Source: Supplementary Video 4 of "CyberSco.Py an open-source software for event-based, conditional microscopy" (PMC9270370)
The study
The authors wrote Python software that analyses microscope images during acquisition (U-NET segmentation) and uses the result to change imaging settings, stage position or microfluidic valves. They test it on budding yeast.

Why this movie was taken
It appears to belong to the "detect and track" test. Two yeast populations (BY4741 background) are mixed in a microfluidic chamber; about 1 in 10 cells carries the histone reporter HTB2-mCherry. The program scans positions, randomly picks a cell with RFP signal, centres it, then tracks it by brightfield segmentation while correcting the X-Y stage. Bottom: brightfield (grey) with RFP overlaid (red, labelled nuclei). Top: x-y plot in µm, probably the path of the tracked cell; the small white mark in the image is probably the tracking point (neither is explained in the text). Printed date and clock run from 17:05:55 to 01:54:51 the next day, about 8.8 h. Frame interval not stated; no scale bar.

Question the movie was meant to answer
How does the chosen cell's position change over time, and how well does real-time stage correction follow it?

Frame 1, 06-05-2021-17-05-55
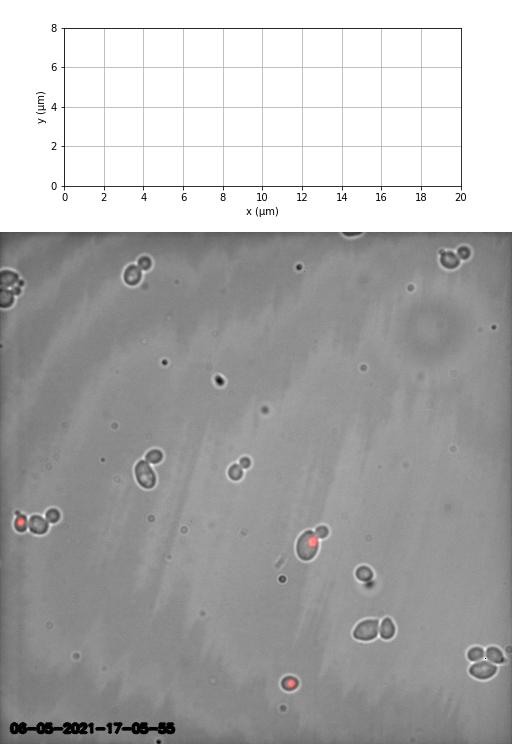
The system is a mixed population of budding yeast in a shallow microfluidic chamber, which probably holds the cells near a single focal plane. Each cell grows a bud, replicates its DNA, moves its nucleus to the bud neck and divides it between mother and daughter. HTB2-mCherry is a tagged histone H2B built into chromatin, so it marks the nuclei of the minority strain and passes to its descendants. Yeast cannot crawl, so a cell's position changes only when neighbours push it, its own bud growth tips it, medium flow carries it or the stage drifts. The experiment asks how far one chosen cell is displaced and whether stage correction keeps up.

The population is now sparse and apparently proliferating: most cells carry buds or sit in small mother-daughter groups, with open space around them, so crowding should exert little force yet. Three cells show labelled nuclei. In the large budded one, the nucleus lies toward the neck and the bud has no histone signal, which fits a stage before anaphase. Another labelled cell has a tiny bud, and the third looks unbudded, probably in G1. The path plot is empty and no cell carries a tracking mark, so the chosen cell is not yet clear.

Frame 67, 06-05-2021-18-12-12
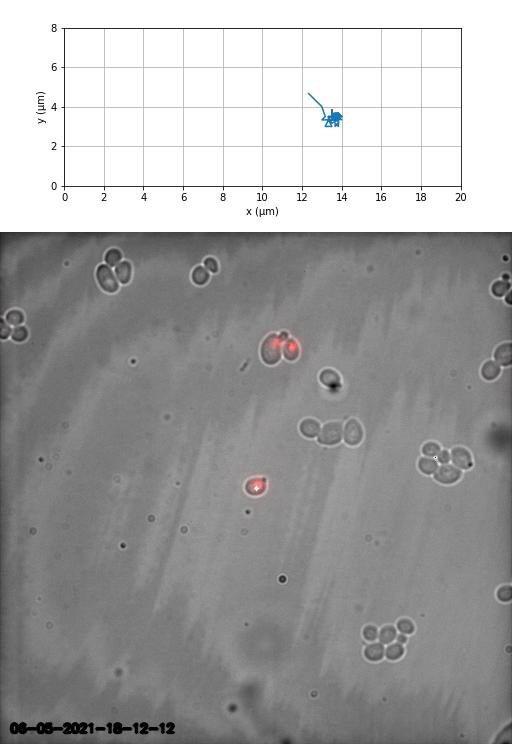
The mixed population is cycling actively, and the tracked cell is the lone labelled one that looked unbudded. It has been brought near the field centre; all cells shifted together, so this is stage movement, not migration. It grew by about a fifth in area while staying unbudded for about an hour, which fits a small G1 cell growing toward Start, and a tiny bump on its edge is now probably an emerging bud. The plotted path first shifts by about 1.5 µm, but the cell keeps the same distance from fixed chamber debris, so that step is the stage finishing its centring. The path then stays within roughly 1 µm, as expected with no neighbours pushing the cell.

The large labelled cell passed through anaphase between about 17:17 and 17:28, when HTB2-mCherry went from the mother alone to both mother and bud. The daughter then enlarged and swung alongside its mother, probably as their connection loosened. A new bud now sits near their junction, fitting the axial budding of haploid yeast. Unlabelled cells are also budding, building small colonies.

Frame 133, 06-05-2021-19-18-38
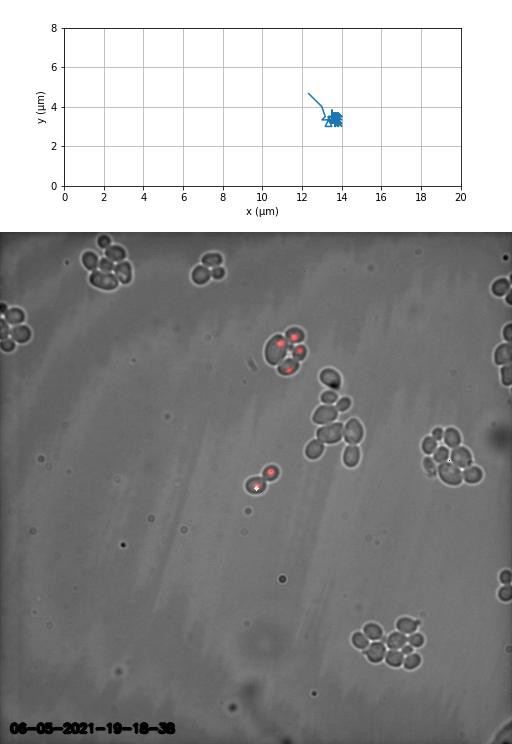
The tracked cell has completed its first nuclear division, confirming that the bump on its edge was a bud. As the bud enlarged, the HTB2-mCherry nucleus moved to the neck by about 18:45, stretched through it from about 18:56 to 18:59 and lay as separate spots in both cells by about 19:01. That puts anaphase about 45 to 50 minutes after bud emergence. Dynein and the Kar9 pathway, known from other work to pull the spindle toward the bud, probably positioned the nucleus. The mark stays on the mother and the path adds only submicron jitter, since the bud extends into open space and hardly displaces her.

The large labelled mother divided again around 18:33, sharing histone with the bud noted earlier, which is therefore hers. Her first daughter reached its own anaphase only around 19:07. Roughly 70 versus 105 minutes fits the longer G1 of small newborn daughters known from other work [PMC2756959]. Four nuclei now mark this family. Unlabelled colonies also expand, and two neighbouring groups now touch after new buds pivoted older cells aside.

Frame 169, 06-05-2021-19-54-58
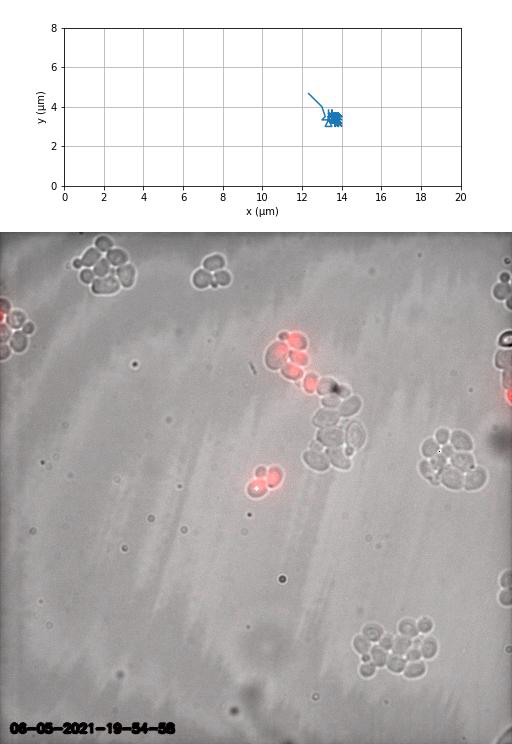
The tracked cell has started a second cycle. By about 19:34, some 35 minutes after her nuclear division, a new bud emerged near the old division site. It is probably hers, since mothers bud again sooner than small newborn daughters, although the daughter also touches it. As the daughter enlarged, she swung alongside her mother. The new bud may help pry them apart. The mother remains marked and her path gains only submicron jitter, because nearby cells can pivot into open space.

In the other labelled family, a bud growing in the centre appears to have wedged the cells apart, and one sister was pushed out until she touched the unlabelled colony by 19:48. A fifth nucleus separated into that central bud at about 19:38 to 19:40. It marks the large mother's third anaphase, about 66 minutes after her second, so she keeps a steady rhythm. Tiny buds have since emerged near her and beside the displaced sister.

The diffuse HTB2-mCherry haze now is a frame-wide imaging change, probably of focus since cell outlines also fade, not histone leaving chromatin. Labelled cells also appear at both field edges, perhaps pushed inward by colonies outside.

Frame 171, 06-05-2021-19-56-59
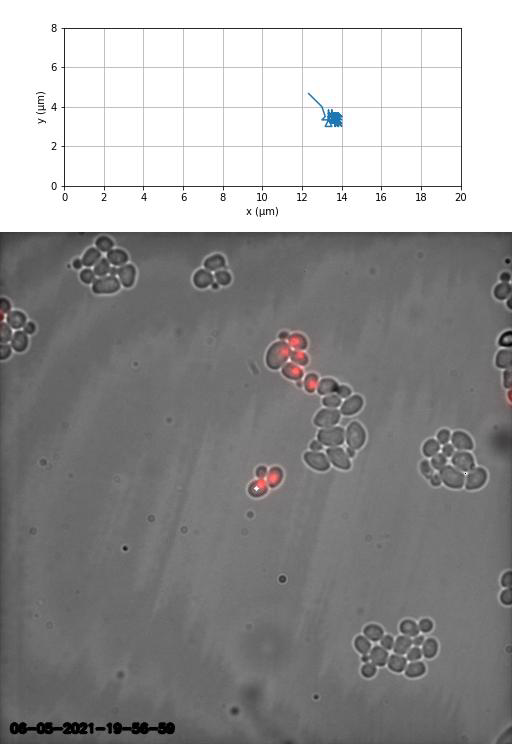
Over these two minutes the cells show no clear new growth, division or displacement, as expected when a cycle takes about 65 minutes or more. HTB2-mCherry is again confined to compact nuclei by 19:55:58, and the outlines hold steady. A return this fast supports the earlier reading that the haze came from imaging, not from histone leaving chromatin.

The sharper signal allows a count. The larger labelled family has five separate nuclei, one per full-sized cell, and its two small buds have no visible histone, so all five probably lie between divisions. In the tracked group, mother and daughter each hold one nucleus and the new bud none, so the second anaphase has not begun. The mother's nucleus lies off-centre, toward the bud and daughter, which weakly favours the bud being hers, though it could also simply remain near the old division site. Her path adds nothing visible beyond its submicron cluster.

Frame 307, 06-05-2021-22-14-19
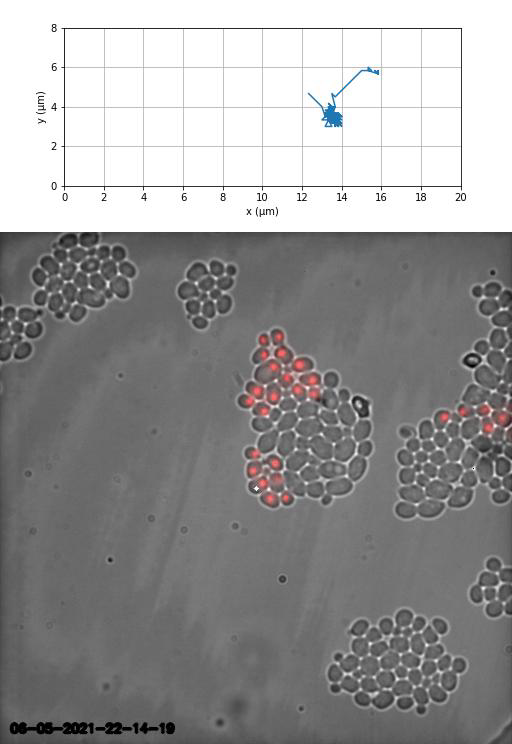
Exponential budding has turned scattered families into crowded, merged colonies. HTB2-mCherry nuclei have risen from two to about seven in the tracked family and from five to about 14 in the other, a doubling time of roughly 75–95 minutes. The tracked mother herself divided near 20:05, when her nucleus stretched into the disputed bud and showed it was hers, and again near 21:17. Her first daughter first divided only near 20:38, again about 100 minutes after birth. The enlarged unlabelled colony's inner cells have flattened, polygonal contacts, a sign of mutual compression. On the far side, labelled cells have moved in from the field edge and joined another unlabelled colony, supporting the earlier guess that growth was pushing them inward.

The tracked family met the unlabelled colony in sudden moves, not by growth alone. Between 21:14 and 21:16 a labelled, budded relative left the family and lodged about 4 µm away on the colony's edge. Between 21:56 and 21:59 the rest of the family shifted against that colony as a group, carrying the marked mother about 2–3 µm toward it. Her path leaves its cluster in one nearly straight step, the mark briefly lies on empty medium, and the stage then recentres on the same cell among the same neighbours. Loosened mother-daughter links, adhesion or medium flow could explain such speed.

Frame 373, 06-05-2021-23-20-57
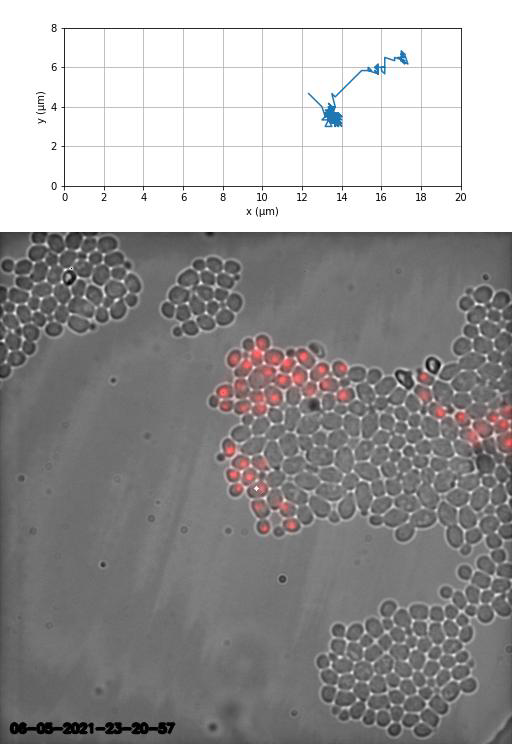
Continued budding has fused the central colony with the unlabelled colony beside it. Their facing edges, about one cell apart at 22:14, first touched around 22:47, and by 23:09 cells packed the former gap with flattened, polygonal contacts. The labelled strain keeps growing: the tracked family shows roughly 11 HTB2-mCherry nuclei and the larger one just over 20, a rise of about 1.5-fold, so about half of the cells completed a division. The tracked mother is one of them; near 22:27 her nucleus extends into a bud on her inner side, about 70 minutes after her previous division. Both labelled families remain patches on the free margin, because most divisions add cells without dispersing relatives.

The tracked path has crept about another 1.5 µm toward the colony interior, mostly between 22:36 and 22:47, then hovered. Chamber debris again shifted oppositely, so the stage followed. Relative to that debris, the family's outer edge moved outward as the marked cell moved inward, leaving it behind a layer of labelled relatives by 22:58. Outward budding by those relatives probably pushed it in. The mark stays on one cell among recognisable neighbours, so the creep is real displacement and not a switch between sisters.

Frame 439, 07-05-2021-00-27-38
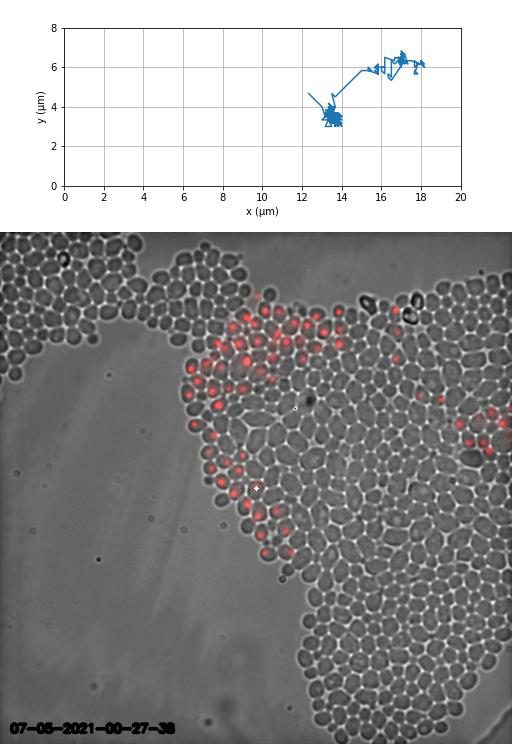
Continued budding is turning separate colonies into one crowded sheet. The bay between the central colony and the unlabelled colony beyond it narrowed until about 00:05 and was packed with cells by 00:16. The larger labelled family met a third unlabelled group at about the same time. Crowding has not clearly slowed the labelled strain: HTB2-mCherry nuclei number roughly 16 in the tracked family and nearly 40 in the other, so at least half of the cells divided, though counts are rough where patches meet. The marked mother probably divided again near 23:35, when histone signal appeared in the small cell on her inner side, close to 70 minutes after her last division. Descendants now form an almost continuous band along the free margin, where new cells can still be pushed into open space.

The free edge beside the larger family advanced about two cell diameters, whereas the tracked path netted only about 1 µm further inward, after a brief excursion that reversed. Chamber debris again shifted oppositely. Near 23:58 her labelled neighbours slid round her within a minute, yet the mark stayed on the same cell. Relatives outside her and packed neighbours behind probably exert opposing pushes that largely cancel.

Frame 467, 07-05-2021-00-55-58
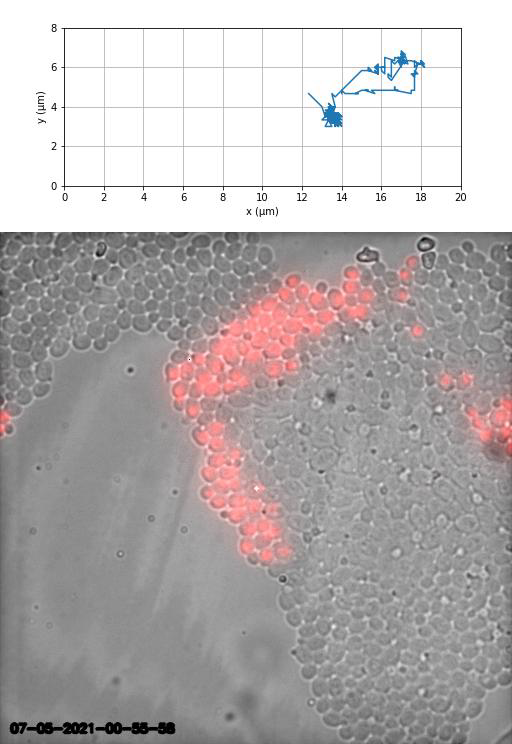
The packed sheet is now pushing its margin into the remaining open space, carrying the tracked cell with it. From about 00:33 its path reversed, first dropping about 1 µm and then running nearly 4 µm toward the free side, at roughly 0.2 µm per minute. Chamber debris shifted oppositely, so the stage followed. The cell keeps the same recognisable neighbours throughout, which rules out a switch between sisters. Neighbouring labelled and unlabelled cells moved out together past the fixed dark spot within the sheet, and the free edge advanced at least as far.

Growth of compressed inner cells, now with fewer outlets, probably generates this flow. My last note's balance of pushes was therefore only temporary.

The marked mother probably divided again while moving. From about 00:45 to 00:51 her HTB2-mCherry signal lies against the small unlabelled neighbour on her outer side, which then gains its own histone signal, about 70 minutes after her previous division, so crowding has not stopped her cycle. HTB2-mCherry stayed in compact nuclei until about 00:51. The later haze accompanies a frame-wide brightness change and blurred inner cell outlines, so a focus change is likelier than histone release, and it prevents a nuclear count.

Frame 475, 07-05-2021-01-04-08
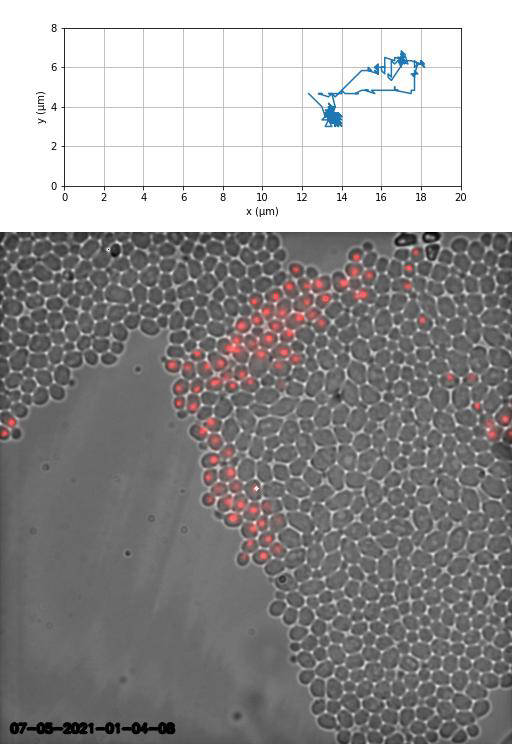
The sheet is still flowing toward open space, and the tracked cell goes with it. Its path adds a little over 1 µm in the same direction in about 8 minutes, close to the earlier 0.2 µm per minute. Chamber debris shifts oppositely while nearby cells and the free margin stay almost fixed around the mark, so the layer moves as a unit with little sliding between neighbours. Tightly packed polygonal cells behind it support growth pressure as the probable driver. The marked cell has a labelled nucleus, partly covered by the mark, and sits among the same neighbours as before, so it is still the same mother.

HTB2-mCherry returned to compact nuclei within a minute, confirming that the haze was an imaging effect rather than histone release. Roughly 22 nuclei now mark the tracked family's patch, against about 16 at 00:27, so division continues under crowding. In the larger family, one bar-shaped nuclear signal separates into two spots by about 01:03, probably a late anaphase, although two overlapping nuclei could look similar.

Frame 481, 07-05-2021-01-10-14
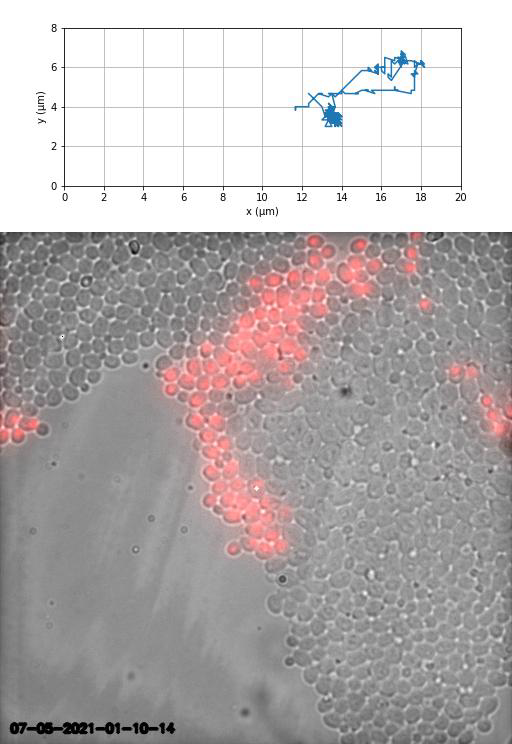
The crowded colonies are now closing the open bay between them from both sides. Measured against the fixed debris, the tracked cell and its labelled relatives keep moving toward open space, adding roughly 1.5 µm in six minutes, close to the earlier rate. Meanwhile the unlabelled colony across the bay and the labelled cells at its far end move toward them by a similar amount, and the tip of the bay shortens. Opposing movements argue against stage drift or medium flow as the main cause and strengthen the case for growth pressure, with each colony expanding where resistance is lowest.

One labelled cell at the free margin moved outward faster than the marked cell, so the edge layer is loosening slightly rather than moving strictly as the single unit I described. The stage still keeps the mark on the same labelled mother, whose nucleus shows clearly beside the mark in the sharper frames. HTB2-mCherry haze at 01:05 and 01:10 is again an imaging effect, and no new division is clear.

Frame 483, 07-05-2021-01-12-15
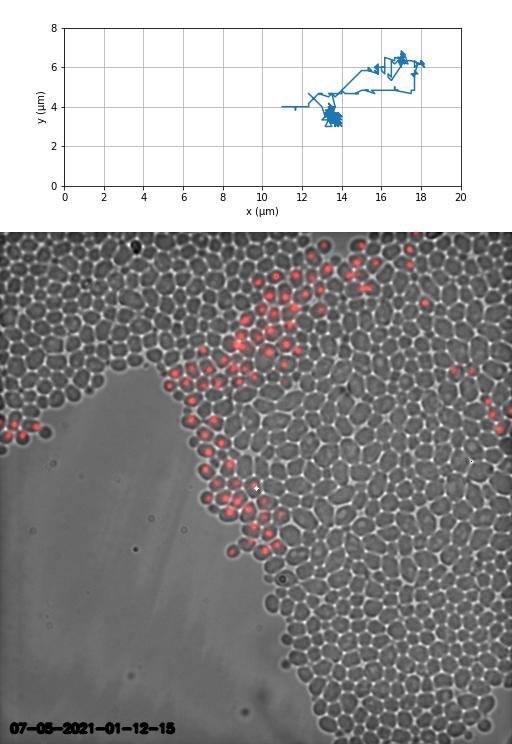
The sheet keeps creeping into the open bay. The marked cell's path adds about 0.65 µm in two minutes, nearly straight toward the free side and close to or slightly above the earlier rate. Its neighbours and the labelled edge cells keep almost the same arrangement around it, so over this interval growth pressure probably shifts the layer without visible rearrangement.

With HTB2-mCherry compact again, one nuclear spot lies within the marked cell, partly covered by the mark, so the cell remains the labelled mother.

Sharper outlines show many inner cells of the central unlabelled colony as large, tightly fitted polygons, while marginal labelled cells are smaller and rounder. Position alone does not explain this, because inner cells of the neighbouring unlabelled colonies are also smaller, with about a quarter to a third less area. The central colony's early cells already looked large, so inherited size is a better guess than compression alone, though slower budding or chamber depth could contribute. One bar-shaped histone signal in the larger family looks longer than a minute earlier, possibly an anaphase nucleus stretching, but no new separation is clear.

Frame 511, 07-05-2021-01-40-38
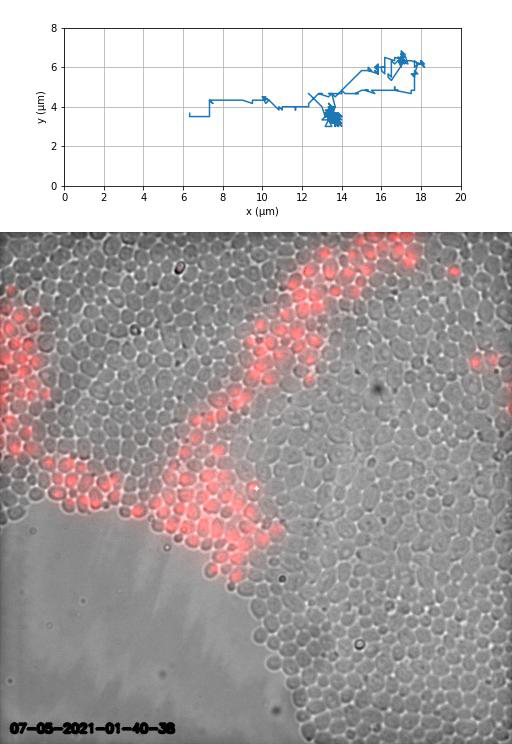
The colonies on either side of the bay have filled its tip and now share one advancing front. The unlabelled colony between the arms flowed outward, and labelled cells at its far end met the tracked family along the margin by about 01:40. Labelled cells therefore largely separate that colony from open space. The tracked family has changed from a narrow strip into a wedge several cells wide, while its link to the larger family has thinned almost to single file. Flow from the expanding colony probably swept edge cells along and sheared this link, so the margin no longer moves as one layer; new divisions may also have added cells.

The marked cell travelled nearly 5 µm toward the free side, slowing between 01:17 and 01:26, then speeding up. Its last steps are large and abrupt, and poorer contrast leaves the mark slightly off-centre, but fixed debris shifts oppositely, so the cell really moves. The mark still sits on the same labelled mother, with one nucleus and familiar neighbours. The brighter HTB2-mCherry haze is again probably an imaging effect, preventing a reliable nuclear count.

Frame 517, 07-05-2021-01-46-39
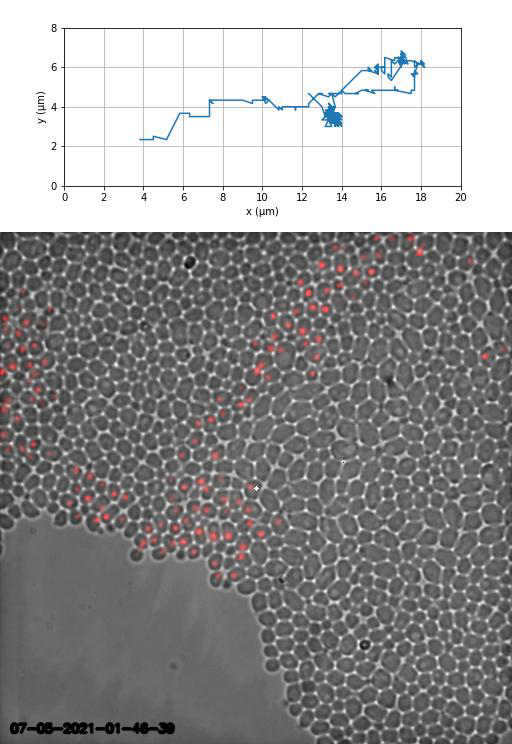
The unlabelled colony between the arms is now pushing out through the thin labelled rim that I said largely separated it from open space. At 01:40 a near-continuous row of labelled cells bridged the far labelled group and the tracked family. By 01:46 that row has opened, and a few unlabelled cells reach the margin there. Measured against fixed debris, the nearby end of the tracked family moved outward about two cell diameters, well ahead of the marked cell, so the wedge is shearing rather than moving as a block. Growth pressure probably escapes through this thin, weakly confined edge.

The marked cell moves nearly 3 µm further toward the free side, mostly by 01:43, then pauses and steps again. Its uneven rhythm partly reflects poorer segmentation in alternating hazy frames, but opposite debris shifts confirm real displacement.

With HTB2-mCherry compact again, the mark still borders a labelled nucleus. Roughly 30 nuclei occupy the wedge, against about 22 at 01:04, suggesting continued division, although immigrants from the far group may contribute.

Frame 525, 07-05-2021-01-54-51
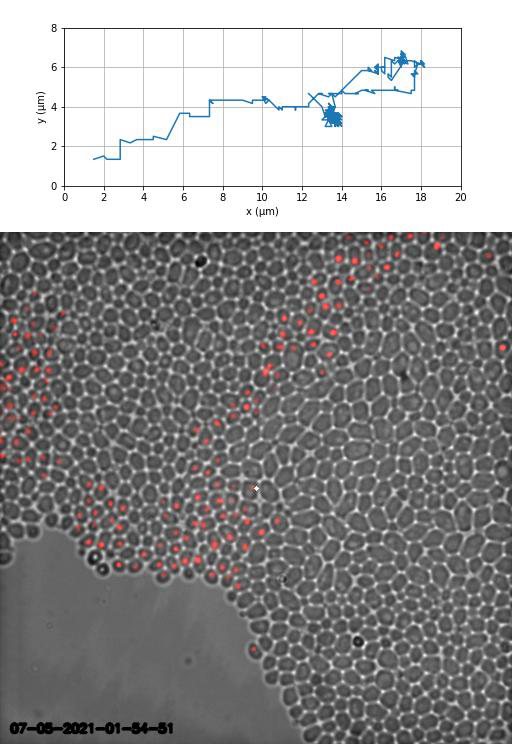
The crowded sheet is still flowing outward, and the marked cell goes with it: its path adds about 2.5 µm in eight minutes toward and slightly along the free side, while fixed debris shifts oppositely. One abrupt 1 µm step near 01:50 may be partly segmentation.

The rim reseals. Labelled cells from the far group and the tracked wedge meet along the margin by about 01:51, so the opening I reported was temporary. Edge cells, pushed from behind but free in front, probably slide past one another easily.

Edge cells can also relocate singly. An unattached, refractile pair appears at the margin by 01:47 and moves along it, probably carried by medium. An isolated HTB2-mCherry cell appears beside unlabelled edge cells only at the end, perhaps shed from the wedge tip, since growth or division could hardly place it there within a minute.

Near 01:50 a histone spot appears in a small cell touching the marked mother, probably her next division, about 65 minutes after the last. Overall, her path stays confined while neighbours are few, then drifts inward and finally about 17 µm outward as the colonies merge. The stage kept up, and the unbroken series of neighbours shows that it followed one mother cell.

